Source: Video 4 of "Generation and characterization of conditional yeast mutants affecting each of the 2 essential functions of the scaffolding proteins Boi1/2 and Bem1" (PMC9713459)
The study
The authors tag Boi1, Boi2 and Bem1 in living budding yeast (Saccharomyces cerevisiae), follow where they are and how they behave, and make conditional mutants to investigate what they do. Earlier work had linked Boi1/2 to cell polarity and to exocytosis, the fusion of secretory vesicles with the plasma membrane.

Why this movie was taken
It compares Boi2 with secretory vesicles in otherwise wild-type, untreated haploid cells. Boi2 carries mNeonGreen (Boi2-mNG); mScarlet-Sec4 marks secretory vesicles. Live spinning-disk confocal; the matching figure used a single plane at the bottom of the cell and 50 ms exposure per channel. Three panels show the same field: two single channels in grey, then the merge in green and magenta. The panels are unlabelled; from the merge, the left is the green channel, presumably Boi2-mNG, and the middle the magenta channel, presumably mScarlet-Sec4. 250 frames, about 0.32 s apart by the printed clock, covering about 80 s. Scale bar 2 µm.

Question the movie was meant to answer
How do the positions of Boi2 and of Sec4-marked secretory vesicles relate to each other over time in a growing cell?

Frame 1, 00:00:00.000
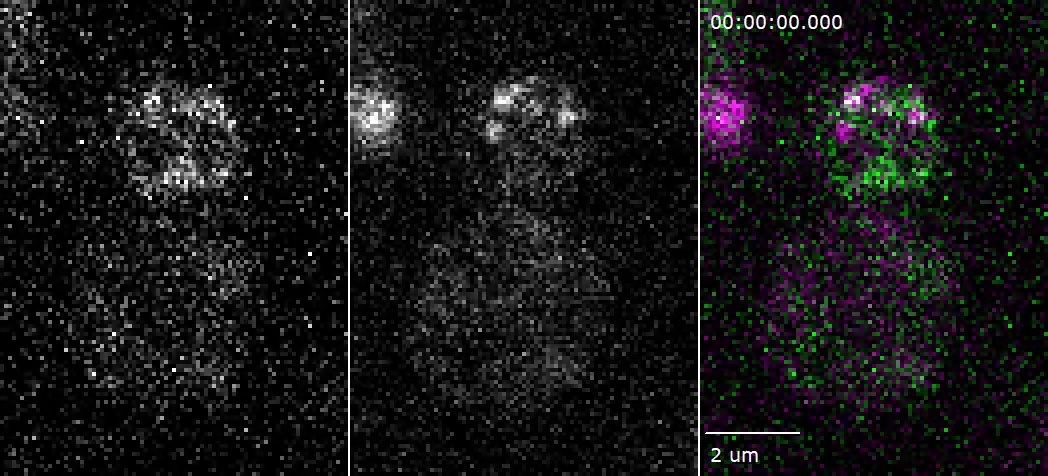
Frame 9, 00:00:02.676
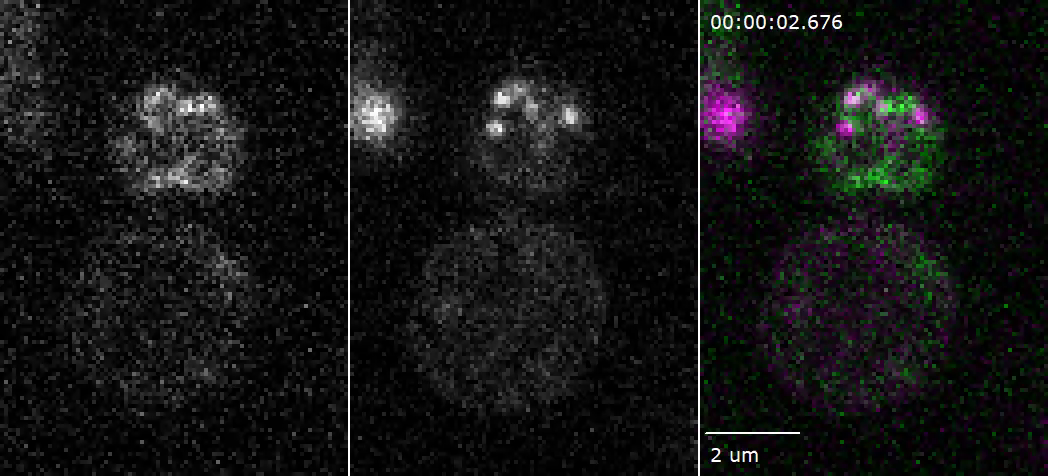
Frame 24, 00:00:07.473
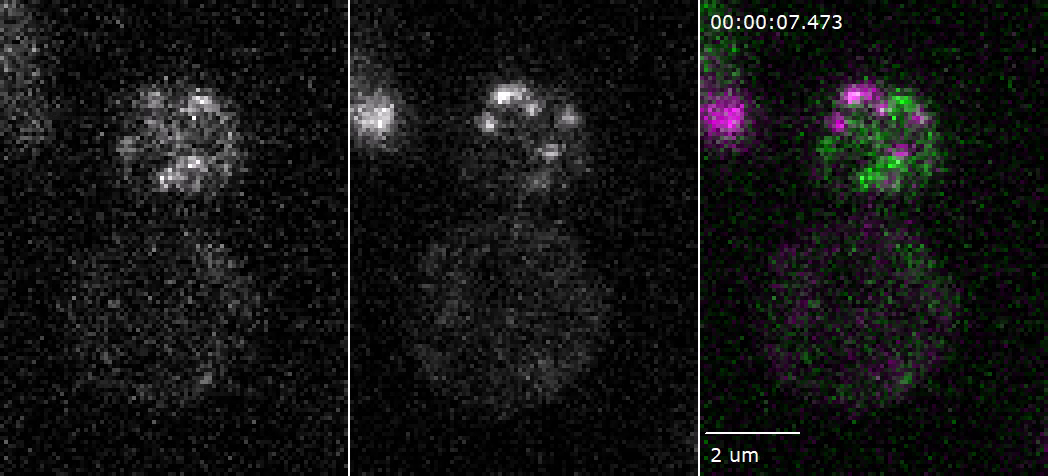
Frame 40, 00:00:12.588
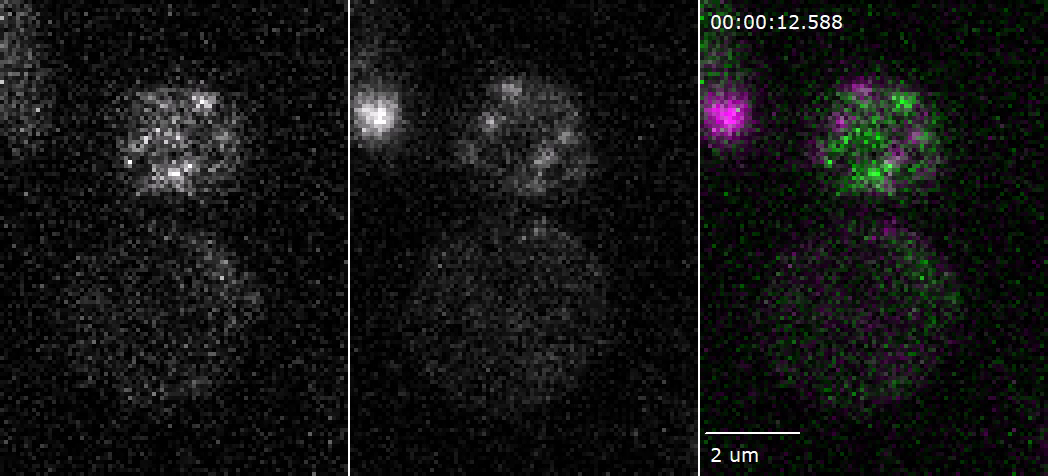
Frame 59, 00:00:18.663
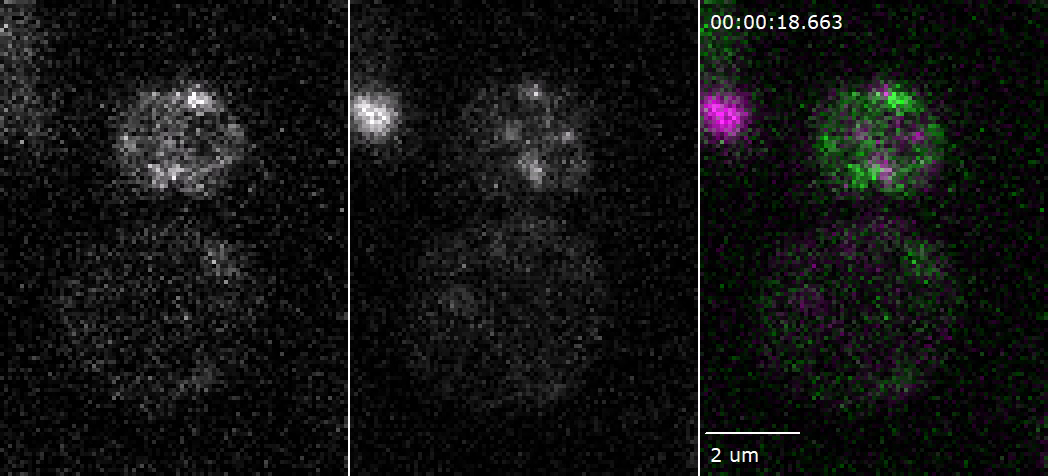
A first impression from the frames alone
Boi2 pattern predicts where vesicles will gather about ten seconds later, but vesicles do not predict Boi2. The measurement in my summary gives Boi2's pattern a similarity of about 0.28 to Sec4's ten seconds later, against about 0.07 the other way round, in each third of the movie. Single sites agree: the neck-facing patch has Boi2 from the start and Sec4 clearly by 14.5-18.7 s, and the neighbour-side flank patch is largely built by 22.8 s with Sec4 appearing near 25 s. The background predicts co-localization, not a direction in time. A cargo protein should arrive with or after vesicles, so a lead of seconds suggests Boi2 domains prime membrane for later tethering (inference). Counter-examples exist, such as the neighbour-side flank at about 77 s. Slower turnover of Boi2 or a slow focal drift could create part of the asymmetry.

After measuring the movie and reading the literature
Vesicles come to Boi2 patches, which often fade
In one growing yeast bud, secretory vesicles tended to gather where the membrane scaffold Boi2 already sat (Boi2 led at 17 of 22 membrane sites), and Boi2 then faded faster than at matched sites without vesicles; a second, mutant bud agreed only weakly, and the cause is untested.

First, what is missing. There is one wild-type bud, one boi1-delta bud, no second wild-type movie, no trace of single vesicle fusion and no causal test.

Yeast secretory vesicles tether and fuse in about five seconds; Boi2 forms membrane patches lasting about 14 s. The first reader claimed that Boi2 foretells where Sec4 gathers ten seconds later, and not the reverse.

The direction holds in this bud. After registration and channel-offset correction, Boi2 resembles Sec4 5-15 s later at 0.40 and earlier at 0.10. Rotating or mirroring the Sec4 movie, which keeps its time course, gives at most 0.15 of asymmetry; the observed is 0.30. Boi2 leads at 17 of 22 spaced sites, against 10.3 +/- 2.2 by chance. It is present in both halves, centre and edge. Bleed-through is not the cause: a neighbour's red spot halves while its green does not.

Ten seconds is not a delay. The curve is a plateau, its peak moves with filtering, the middle third barely shows it, and with slow changes removed the asymmetry is only about 2.3 SD.

The asymmetry has two halves. Boi2 is high at Sec4 sites for 20 s beforehand, then falls from 0.93 to 0.36 SD in 5 s. At sites matched for Boi2 level and recent history, 0.61 SD is left after 5 s with Sec4 and 1.12 without. The neck patch is an example: Boi2 from the start, Sec4 peak at 25 s, Boi2 gone by 45 s. The strict counts are softer: of 61 Sec4 rises, 51% had lower Boi2 at 5 s; of seven separable visits, six did.

The boi1-delta bud agrees in sign: 14 of 22 sites, matched Boi2 0.54 against 0.89, Boi2 falling in 4 of 5 visits. Its Boi2 lead is within 2 SD, and its first half shows nothing.

What is seen is an order in time. That Boi2 primes membrane, or that vesicles disperse Boi2, is inference; a shared upstream domain or patch ageing would look alike. Poor recovery of bleached Boi2 and known depletion by membrane flow would fit loss; Boi2 in fusion-blocked sec mutants shows no evident build-up, which does not help it.

The source reports partial colocalization only; Fig. 3f shows the neck site Boi2-only, then overlapping, without comment. Gingras et al. proposed Boi2 patches as tethering hot-spots, so the lead is half expected. The measured order and the faster loss are what I did not find in print.

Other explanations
1. Shared upstream domain (active Cdc42, PIP2, actin cable ends) recruiting Boi2, then vesicles, then collapsing: not excluded, about 40%; fits all data.

2. Ageing: vesicles arrive late in the life of a patch that would fade anyway. Matching on Boi2 at two times controls this only partly; not excluded, about 20%.

3. Finite-sample coincidence from slow Boi2 turnover: autocorrelation alone gives a symmetric curve on average; the chance spread was measured with rotated/mirrored Sec4 and all were smaller. About 10% for the main movie; rotations are not independent and this is one cell. For Video 5 it is a live alternative (1-3 SD).

4. Focal drift with vesicles lying inside the membrane, or axial chromatic offset: for it, Boi2 becomes more ring-like at the end (ring/centre 1.44) and the bud shifts 1-2 px in the last 16 s. Against, mother outline changes about 1 px (24.4-25.6) over 80 s, by geometry (inference) a few tenths of a um, and the effect is in both halves, centre and edge. About 10%.

5. Lateral drift or misregistration: result unchanged with or without correction. Unlikely. In Video 5 the mother-based offset fit hit its search limit, so three offsets were tried, with the same sign.

6. Bleaching: removed by per-frame normalisation. Unlikely.

7. Bleed-through: at the neighbour's bright Sec4 spot red fell from 192 to 102 while green went 47 to 50, slope -0.06. Not the main cause.

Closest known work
PMC9671497 (Gingras et al. 2022, opened in passages), nearest: many but not all exocyst-marked vesicles tether at Boi2 puncta; Boi2 patches (median 16.5 s) outlive tethering (about 5 s) and are offered as a possible basis of tethering hot-spots. Same: Boi2 as a lasting site visited by vesicles, so a Boi2 lead is half expected. Left as new: measured order in time at shared sites, and faster Boi2 decline where Sec4 gathers (one wild-type bud, one boi1-delta bud).

PMC11437197 (fission yeast membrane flow, Nat Commun 2024, opened in passages): secretion-driven flow depletes slow-exchanging membrane proteins from secretion zones. Same: a possible mechanism for loss. Differs: cell-pole scale, Cdc42 and its GAPs; no Boi/Pob1 passage surfaced.

PMC9713459 (source, opened in passages): partial colocalization in stills and video.

Abstract openings only: PMC3730058, PMC4985162, PMC7409549. Masgrau 2017, Kustermann 2017 and Glomb 2020, cited in the source, were not found by search and not read, so the novelty statement is limited.

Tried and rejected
A discrete 10 s delay: rejected. 'In each third': middle third fails after filtering. Drift, offset, bleaching and bleed-through as whole explanations: not supported. Time-mean subtraction makes long-lag values negative (known bias); not used as evidence. Video 3 as negative control: 10 frames at 3 s, not usable. Video 5 first half: neither direction (Boi2->Sec4 0.049, null sd 0.116; Sec4->Boi2 -0.028, null sd 0.069); Video 5 centre: no Boi2 lead (0.023, null sd 0.126); Video 5 edge: no significant loss (-0.057, null sd 0.054). Rises of Sec4 at single sites: Video 4, 61 rises, Boi2 0.45 at 0 s, 0.42 at 5 s, 0.10 at 10 s, 51% lower at 5 s; Video 5, 42 rises, Boi2 before arrival within about 1 null SD, 64% lower at 5 s. Distinct visits: 7 and 5, too few. Blocked-fusion images show no evident Boi2 build-up. Checks failed technically; a check ran only in part.

